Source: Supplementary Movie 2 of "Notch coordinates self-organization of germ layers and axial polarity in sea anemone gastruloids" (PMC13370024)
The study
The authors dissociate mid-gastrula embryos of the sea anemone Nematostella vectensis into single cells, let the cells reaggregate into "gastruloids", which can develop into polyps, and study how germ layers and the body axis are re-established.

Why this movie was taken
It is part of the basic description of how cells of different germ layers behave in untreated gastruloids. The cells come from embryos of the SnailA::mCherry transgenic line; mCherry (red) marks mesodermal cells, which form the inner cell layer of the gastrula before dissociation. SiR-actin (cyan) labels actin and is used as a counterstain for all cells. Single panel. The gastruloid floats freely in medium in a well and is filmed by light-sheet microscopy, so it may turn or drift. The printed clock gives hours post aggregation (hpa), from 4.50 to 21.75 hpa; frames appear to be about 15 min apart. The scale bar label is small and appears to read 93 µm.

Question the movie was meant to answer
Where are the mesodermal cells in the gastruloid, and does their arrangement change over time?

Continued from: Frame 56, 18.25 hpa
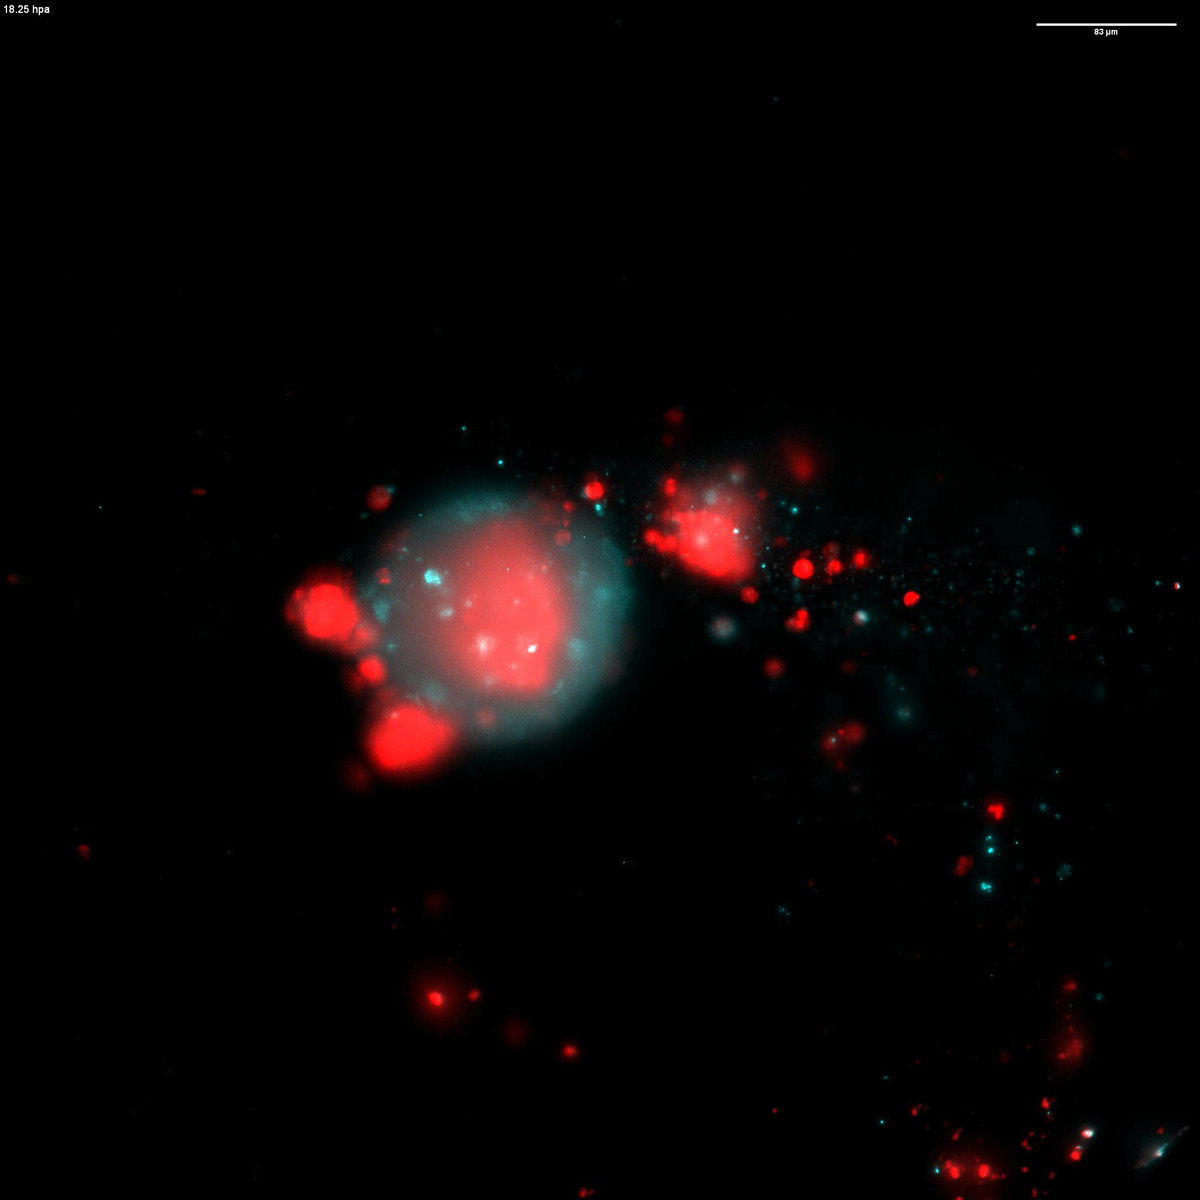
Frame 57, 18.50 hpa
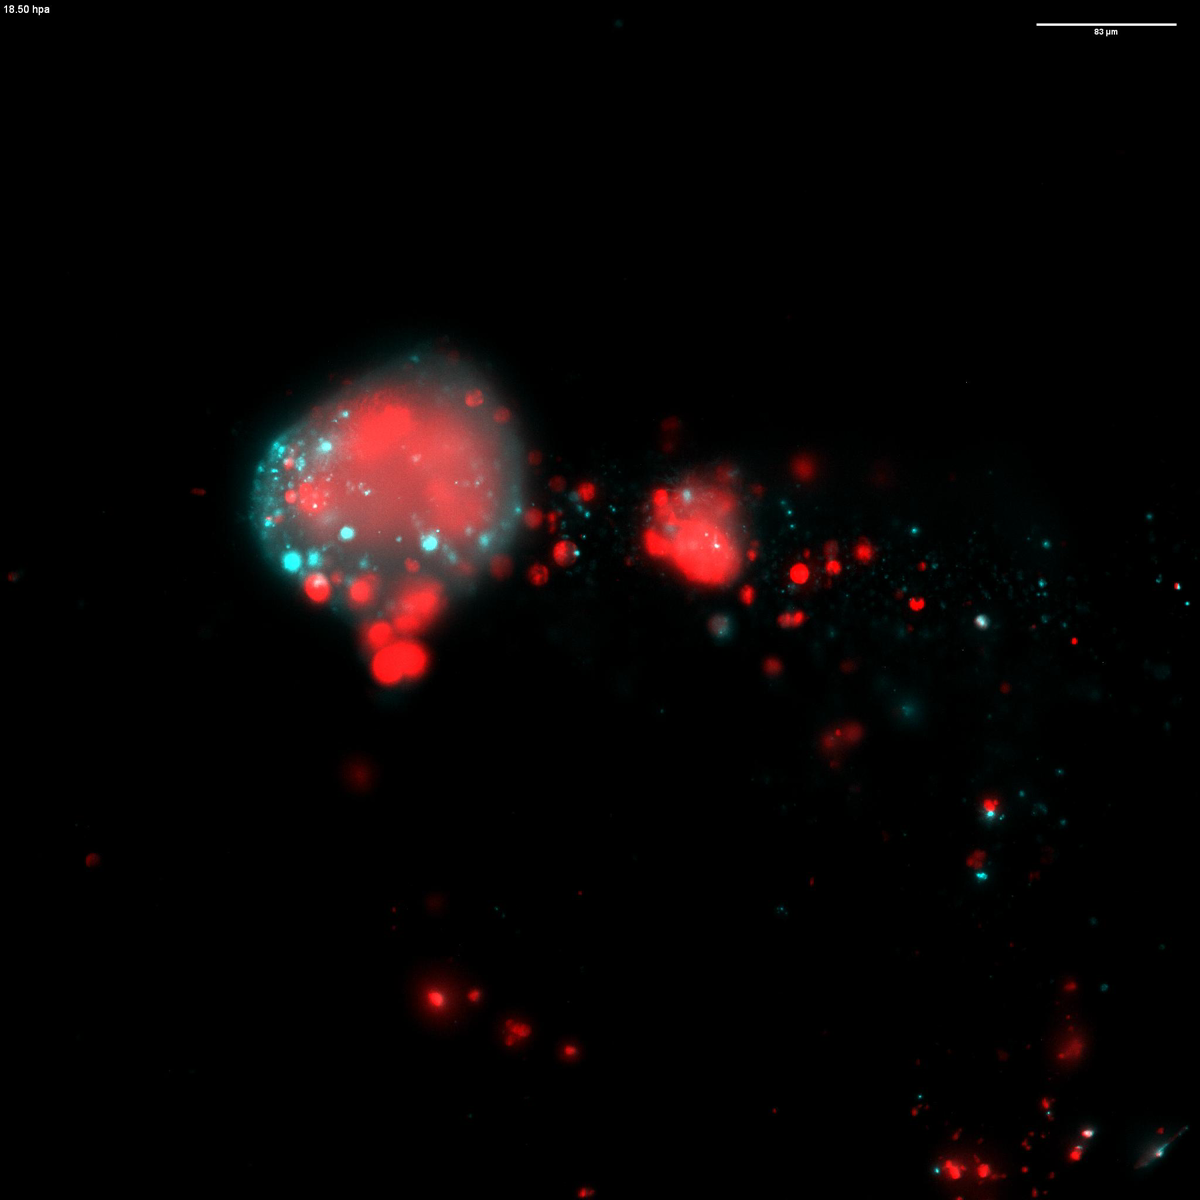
The gastruloid abruptly travelled roughly 100 µm and turned to show another face, while the detached mesodermal ball and loose cells nearby moved little. Bulk flow is therefore unlikely; ciliary beating by the outer cells is a plausible motor, though cilia are not resolved. From this new view the mesodermal mass still lies within an mCherry-negative rim. A patch on the surface would probably have swung to the margin, so this is the best support yet for internalisation. The mass looks broader and has denser regions within a paler mCherry haze, more likely its other side than 15 minutes of spreading.

The two external clusters now appear as a stack of rounded groups at one tapered end. They may overlap in this view, so fusion or break-up cannot be inferred. The newly exposed surface carries many actin-rich puncta and small mCherry-positive bodies, perhaps adhering or extruded cells. The detached ball looks compact again, so its earlier fuzziness was probably focus rather than fragmentation.

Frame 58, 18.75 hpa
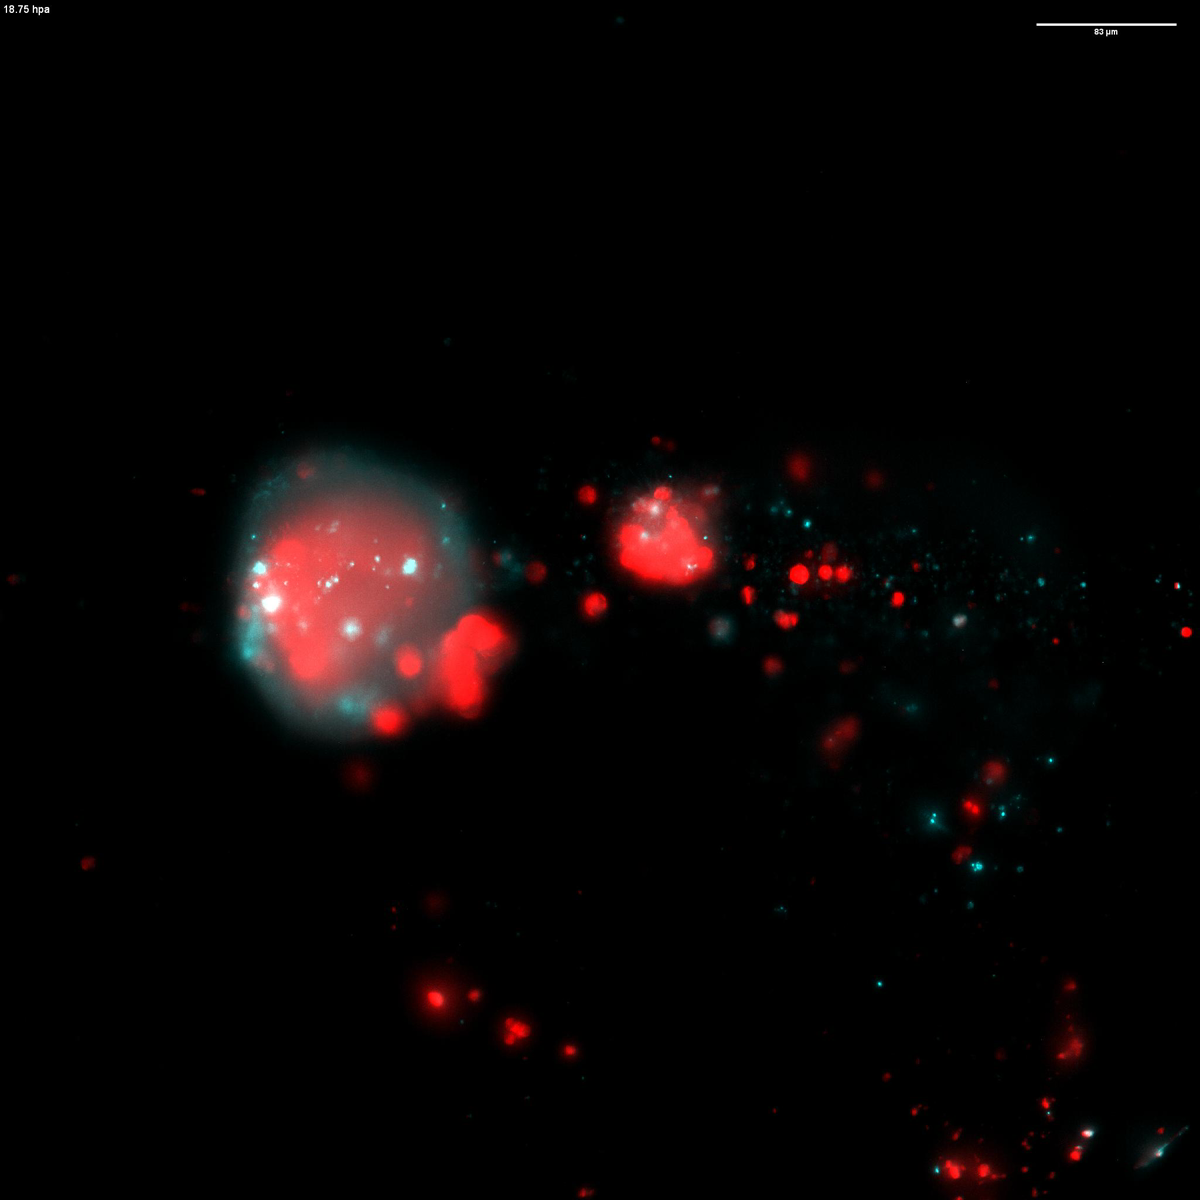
The gastruloid again travelled and turned as one mechanically coupled tissue, moving roughly 65 µm and rotating by about 50°. Actin-bright spots, small mesodermal cells and the attached clusters kept nearly the same arrangement, so most displacement is not sorting. The detached mesodermal ball moved much less, so self-propulsion remains plausible.

The mesodermal mass still lies inside an mCherry-negative rim. After two abrupt changes of view it has not appeared as a patch on the margin, which strengthens the case for internalisation. One dense region turned with the body, but another now appears farther along the same flank. Because central actin spots shifted slightly relative to the outline, a small roll probably exposed deeper mesoderm rather than cells redistributing within 15 minutes.

The external clusters now form a lobed band along the margin and protrude less than the stack did. They may be joining and flattening against the body, but the tilt could produce the same shape. They remain outside, so sorting is still incomplete.

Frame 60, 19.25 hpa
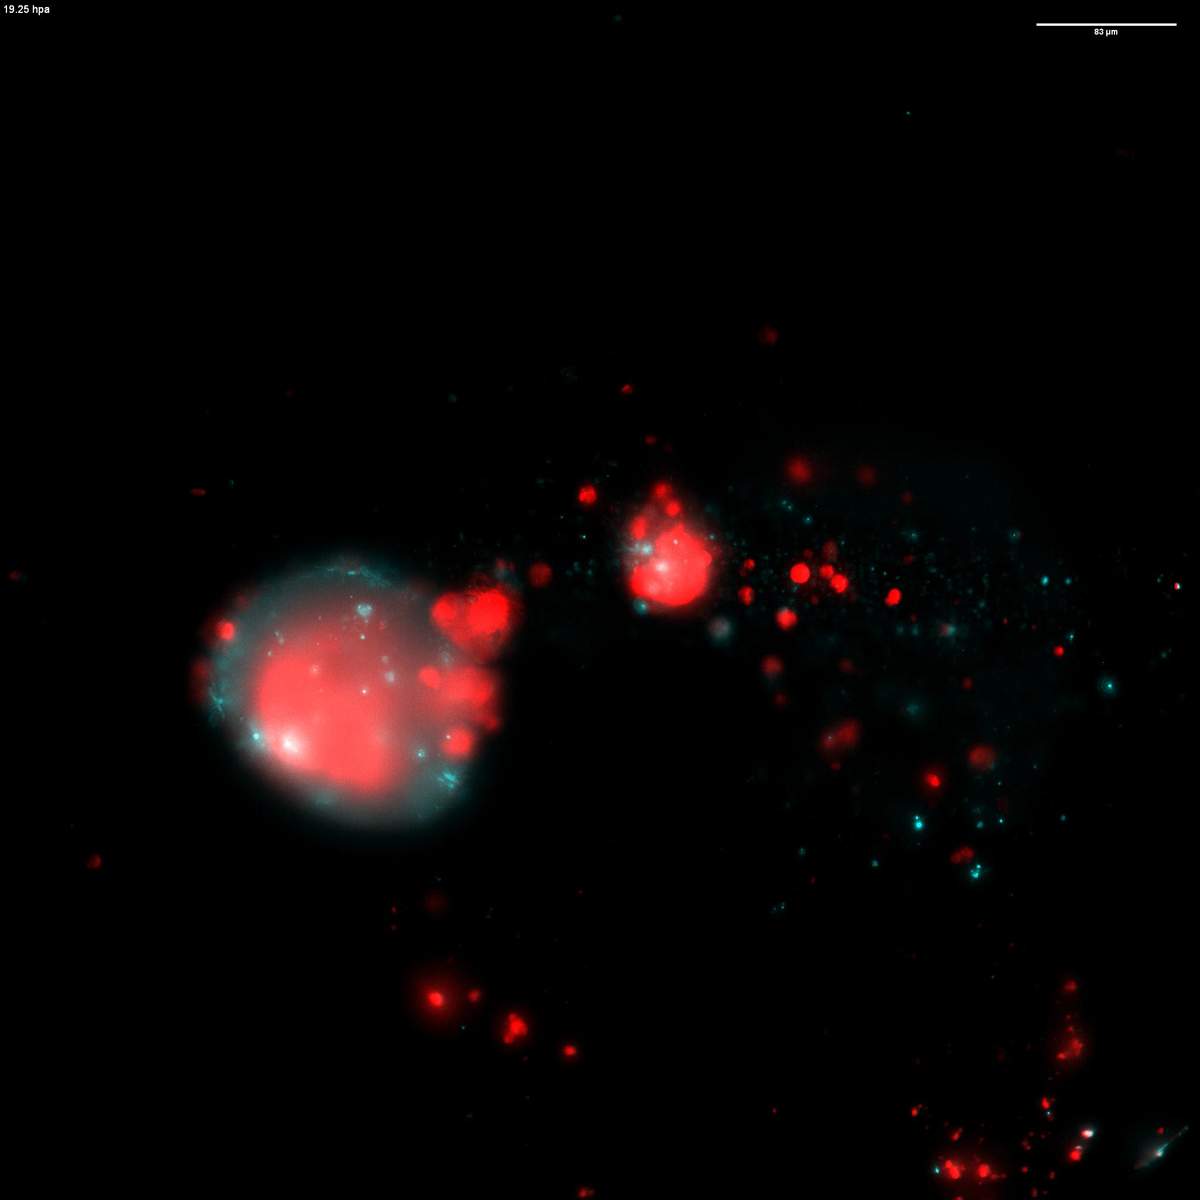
The gastruloid keeps its inner mesoderm enclosed while it continues to travel, moving about 60 µm and turning roughly 45°, with the attached clusters and the brightest actin spot swinging the same way. The separate dense regions of mesoderm now read as one brighter, broader mass, already forming at 19.00 hpa. Cohesive packing could produce this, but the spots over the centre shift relative to the outline, so a roll bringing the mass into better view is at least as likely. The mass lies off-centre, with a thin mCherry-negative rim on one flank and paler tissue opposite; it does not breach the margin.

The external mesoderm separates in this view into a protruding ball and a looser lobed group, so my suggestion that these clusters were joining and flattening now looks unlikely. Fine actin processes reappear on several margin patches, probably surface specialisations turned into focus. The detached ball stays put but shows a smooth, compact core with looser cells on one side, so it is probably turning or rounding up independently.

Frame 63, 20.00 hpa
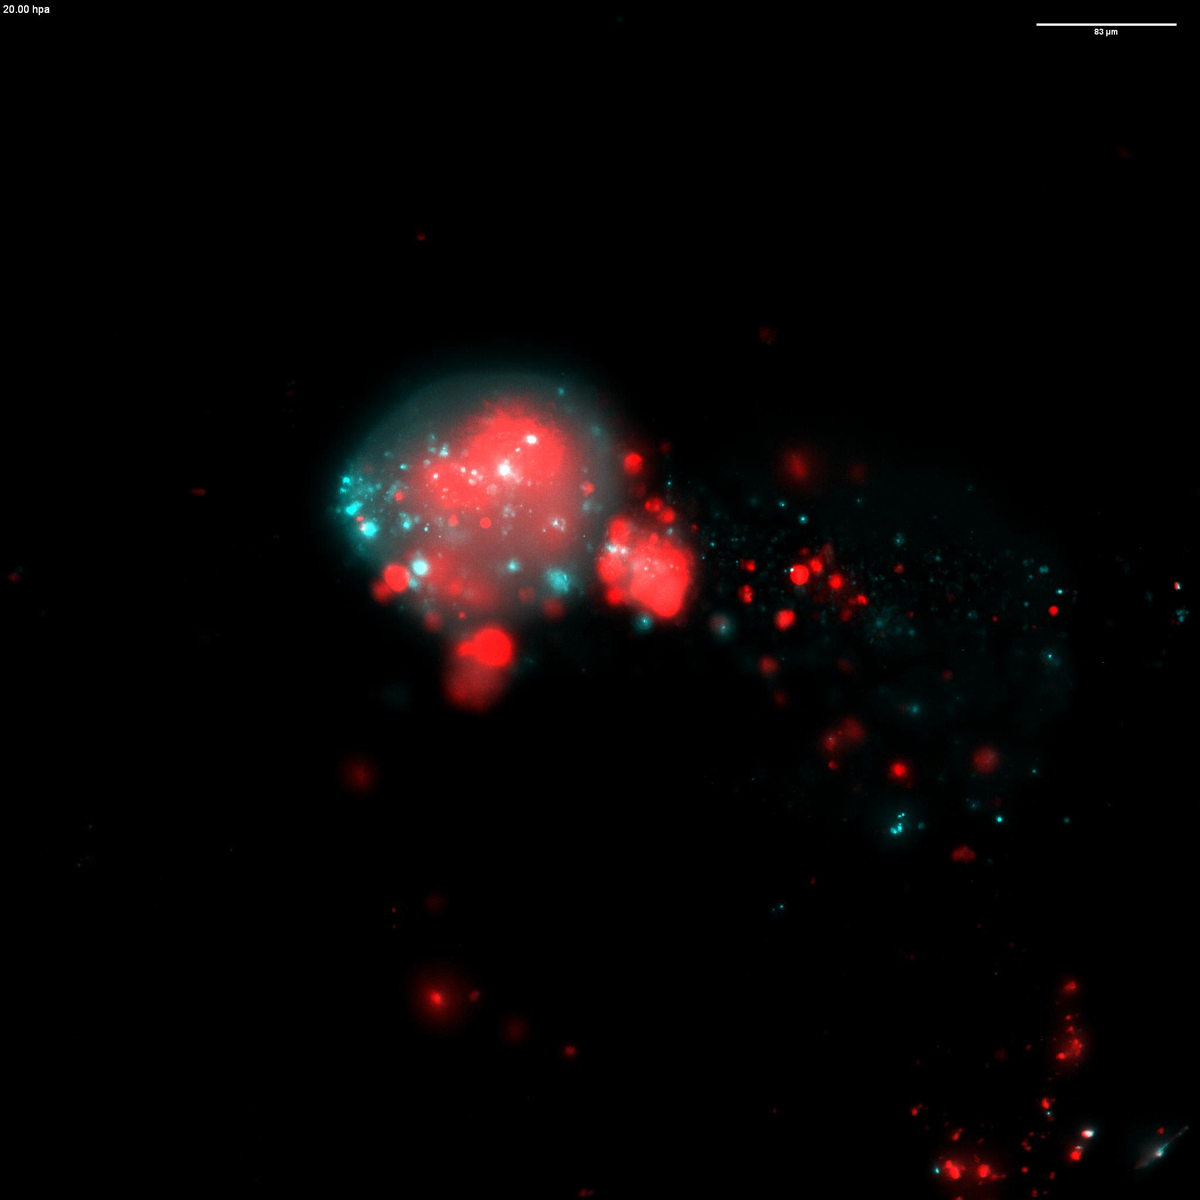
The gastruloid's inner mesoderm stays enclosed through another abrupt change of view. The body holds nearly still until 19.75 hpa, then within 15 minutes travels roughly 140 µm and turns strongly to expose a face studded with actin puncta and small mCherry-positive bodies, much like that seen at 18.50 hpa. Loose cells nearby barely move, so intermittent ciliary propulsion remains plausible.

The dense mesoderm now appears smaller and eccentric, with a paler haze toward the end bearing external clusters, yet an mCherry-negative rim still surrounds it. This sudden change favours my earlier roll explanation over packing into one mass. Probably the actin-rich puncta lie on the overlying surface.

Before the turn, the protruding external cluster became rounder and more compact against the margin. External mesoderm still projects afterward, so exclusion persists. The gastruloid has now come alongside the detached mesodermal ball, which moved little; whether they touch or adhere again cannot be told from one frame.

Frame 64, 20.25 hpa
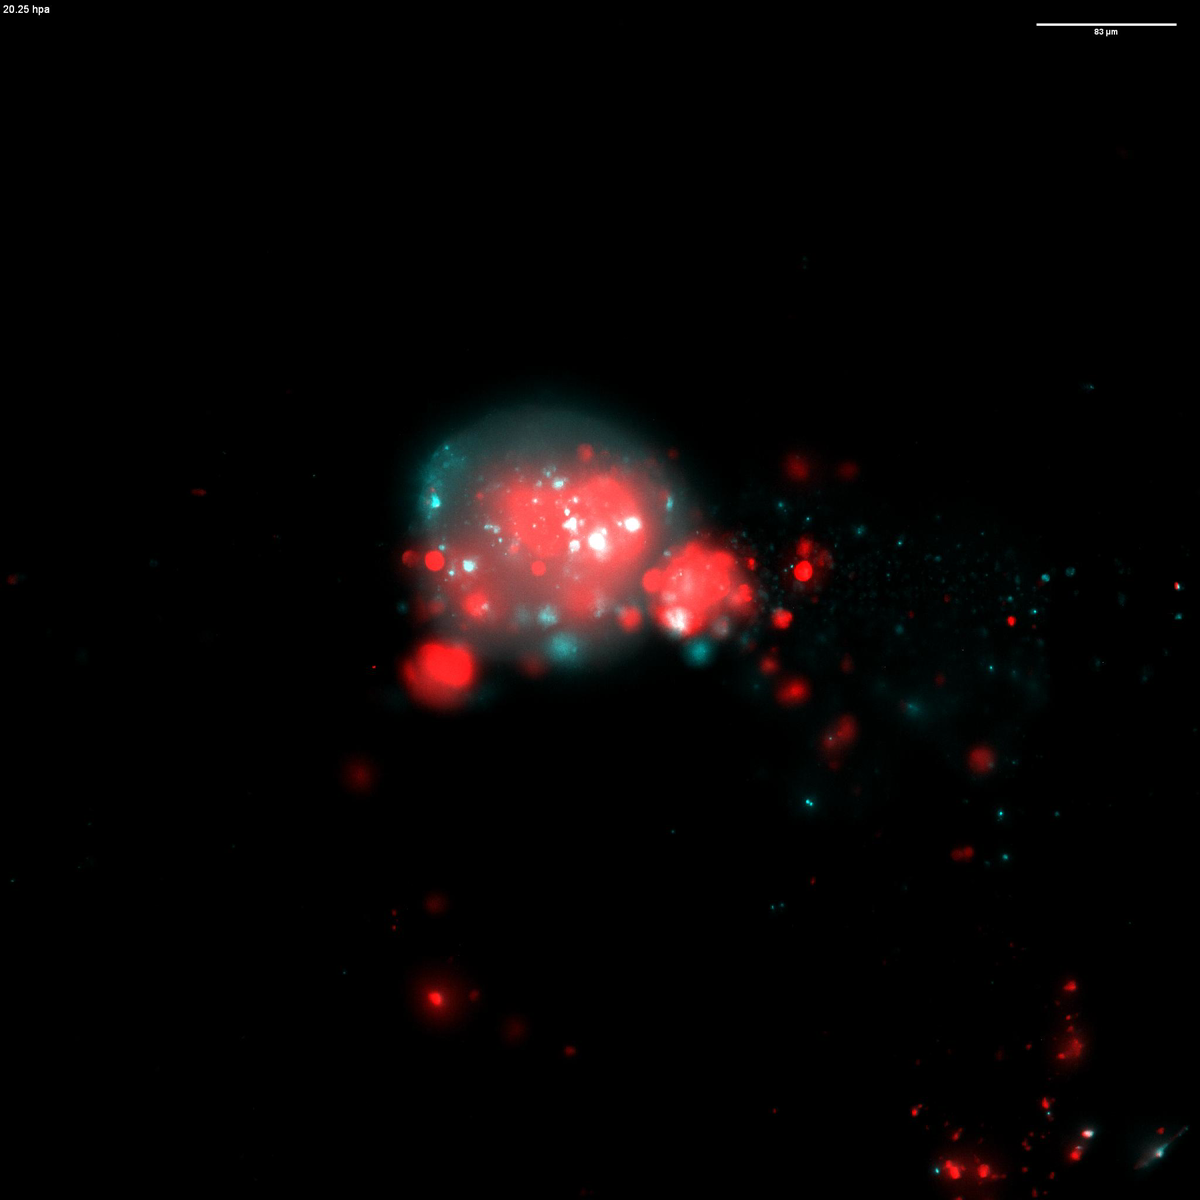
The gastruloid keeps turning as one tissue with its mesoderm enclosed, and now carries or pushes the detached mesodermal ball. The body moves roughly 50 µm and rotates about 35–40°; the bright actin spots, a small surface mCherry-positive cell and the attached external cluster all swing in the same sense. Inside, the mesoderm again looks broad, with two dense regions in a paler haze. Such a quick return to the earlier appearance fits a roll rather than cells spreading, and the mass still stays off the margin, beneath a thick mCherry-negative cap on one side.

The ball shifts about 35–40 µm in nearly the same direction while several loose cells beside it stay put, so physical contact is likely. It also turns or rolls, showing a lumpier face with an actin-rich patch. Weak re-adhesion or simple pushing could explain this; its rounded boundary shows no sign of incorporation. The attached cluster's two parts now overlap, probably through the turn, and it still protrudes.

